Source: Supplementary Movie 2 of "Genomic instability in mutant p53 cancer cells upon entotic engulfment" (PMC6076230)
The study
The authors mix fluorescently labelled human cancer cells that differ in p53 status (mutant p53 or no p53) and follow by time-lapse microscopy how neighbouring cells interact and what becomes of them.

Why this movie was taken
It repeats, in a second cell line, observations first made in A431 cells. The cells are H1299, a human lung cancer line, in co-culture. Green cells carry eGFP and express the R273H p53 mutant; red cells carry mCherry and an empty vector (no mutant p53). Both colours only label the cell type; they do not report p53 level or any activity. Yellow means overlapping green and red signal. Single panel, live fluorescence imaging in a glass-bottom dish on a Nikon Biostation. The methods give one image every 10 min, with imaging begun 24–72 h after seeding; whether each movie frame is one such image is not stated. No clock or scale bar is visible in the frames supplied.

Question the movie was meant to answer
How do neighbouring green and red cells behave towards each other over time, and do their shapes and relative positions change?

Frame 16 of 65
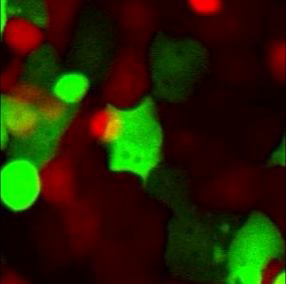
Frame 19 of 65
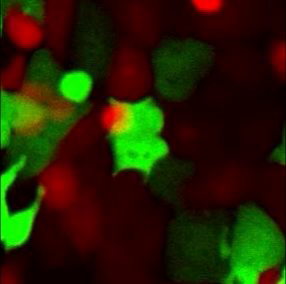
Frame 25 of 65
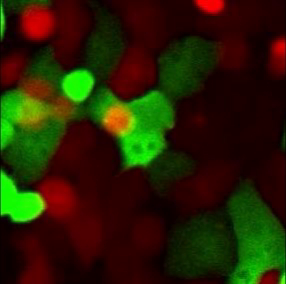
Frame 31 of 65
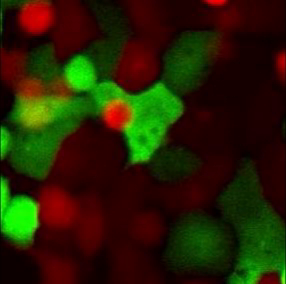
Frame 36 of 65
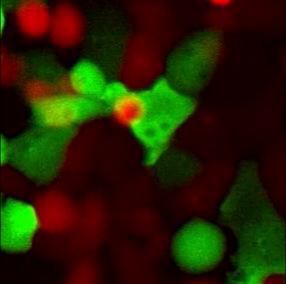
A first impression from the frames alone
Apparent uptake is stepwise: inward jump, stall in an open cup, then late closure. Frames: the body slips inward over a few frames, sits in a notch with its outer face bare from about frame 25 to 36, then gains a full eGFP-overlapping rim by about frame 42. The arm passes the body before closure, contacts a mutant neighbour, beads, and retracts only once the rim closes. Inference: the arm may act as a hook or anchor, and closure may be a separate, rate-limiting step. In entosis the inner cell drives entry, so host protrusion would point to a different or mixed mechanism. Projection only: sliding in depth could mimic this.

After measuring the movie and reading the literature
Open-cup stage before a cancer cell swallows another
In one filmed event, a small round red cell rests over or under the edge of a green mutant-p53 cell, sinks into an open pocket at its flank for about two hours, and is then surrounded in the image plane, a sequence that resembles one already described for cell-in-cell entry in cultured tumour cells.

A compact red p53-null body becomes surrounded, in the image plane, by a green mutant-p53 H1299 cell. This is one event. No depth, actin, viability or inhibitor data exist for it, so cause is untested. The reader saw three acts: jump, stall in an open cup, late closure. The open cup and late closure hold; the jump does not as worded, and the stall is not static.

For 22 frames the body lies over or under the host's edge. Host green inside it stays at 0.74-0.82 of neighbouring cytoplasm: nothing is displaced although the composite looks like entry. The 'jump' at frames 15-21 is mostly a slide along the flank with the host moving too; distance to the host's dark spots barely changes (45 to 42 px). Real indentation comes at frames 23-28, when host green inside the body falls to 0.19 and a hole opens. The outline is 20-30 degrees bare at 24-25 but 60-90 degrees in 26-36, so the cup reopens as the body sinks. The body then steps inward (34 to 28 px, frames 36-39) while the outline closes over frames 37-42. An arm passes the body at 19-24, touches or overlaps green neighbours, beads, and is gone by 50.

Readings against a tidy story: the left rim thins again at 45-46, and green inside the body drops again at frames 53 and 65. Complete enclosure in depth is not shown. Depth overlap alone still fits poorly, because a hole persists and travels with the host.

The full sequence repeats in 0 of 5 other movies opened. The only one showing entry, Movie 1, closes in steps without a visible arm or long pause, at a coarser interval. That speaks against a required arm. Whether closure is rate-limiting cannot be told.

The reader took host protrusion to point away from entosis. In adherent A431 and MCF7 cells, Garanina and colleagues describe a cavity, deep crater and flattened host protrusion as part of entosis, so protrusion does not discriminate. The next rival is host-driven uptake of a dying round cell; the body's viability is untested.

The source paper prints this event in Supplementary Figure 1f, open cup included, without describing it. By eye, the 6.0 h panel matches frame 54-55 and the 7.5 h panel frame 46, so one panel is out of order and the pre-closure moment is missing; legends a and f seem exchanged. The matching panels give about 10 min per frame, hence about two hours of open cup (inference).

Verdict: a live example of a known entry route, with timing from one event; modest interest.

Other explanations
1) Host-driven uptake of a dead or dying rounded cell (efferocytosis or cannibalism), about 25%. FOR: the body is about 30 px across against about 44 px for a rounded green cell (one cell compared), stays round for 65 frames, and the host extends an arm. AGAINST: mCherry stays bright with no fragmentation; the paper finds most internal cells alive, not tested for this one. 
2) Depth overlap only, or incomplete enclosure, about 15%. FOR: widefield, and frames 1-22 really are overlap (ratio about 0.8); after closure the ratio varies between 0.20 and 0.55, and the left rim thins at 45-46. AGAINST: host green is displaced to 0.19 at 28-33 and the hole travels with the host to frame 65; stacking alone would not remove green. 
3) The pause is imposed by the host's migration and neighbours rather than by a closure step. Compatible with the main account and not separable: host changes shape in 24-36, and closure coincides with its move right. 
4) Arm as hook or anchor, about 5%: supported only by timing in one event; Movie 1 closes without a visible arm (0 of 1).

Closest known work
Nearest opened: PMC5624876 (Garanina 2017, passages), adherent A431 and MCF7: attachment deforms the host, a cavity then deep crater forms, the host covers the invader with a flattened membrane protrusion; cytochalasin B inhibits. Same: order of contact, crater, host protrusion, closure. Differs: their entry sequence comes from scanning EM of fixed cells and their time-lapse followed marked cell-in-cell structures hourly. Left as new: the timing in one live H1299 event (about two-hour open cup) and a lateral arm of unknown role. 
PMC10787830 (passages opened): live entosis as contact, internalisation, degradation; internalisation 21 h after contact in one event. Same: delay between contact and internalisation; differs: no cup or arm in the passages read. 
PMC6076230 (source, opened in part). PMC6113285 (correction, opened). Not opened, abstracts only: PMC12524069, PMC10907354, PMC9102690, PMC8191298, PMC8585483.

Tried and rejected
Two automatic trackers of the host's dark spots: the first merged the spots, the second drifted onto the host edge at frames 20-36. They disagree in that interval (about 33 and 45 px), so distances rest on hand-seeded points (36-38 px), whose frame-46 value is mislocated and unused. Mean green in the body core mixes covered and uncovered halves and was replaced by the host-side ratio. Rim dips at 60-120 deg in frames 39-44 are the red cell pressing the host's upper edge. Dips on the left at 45-46 are real thinning and are reported. Literature: searches for phagocytic pause and entosis stall returned no paper measuring such a pause; this is not proof of absence.

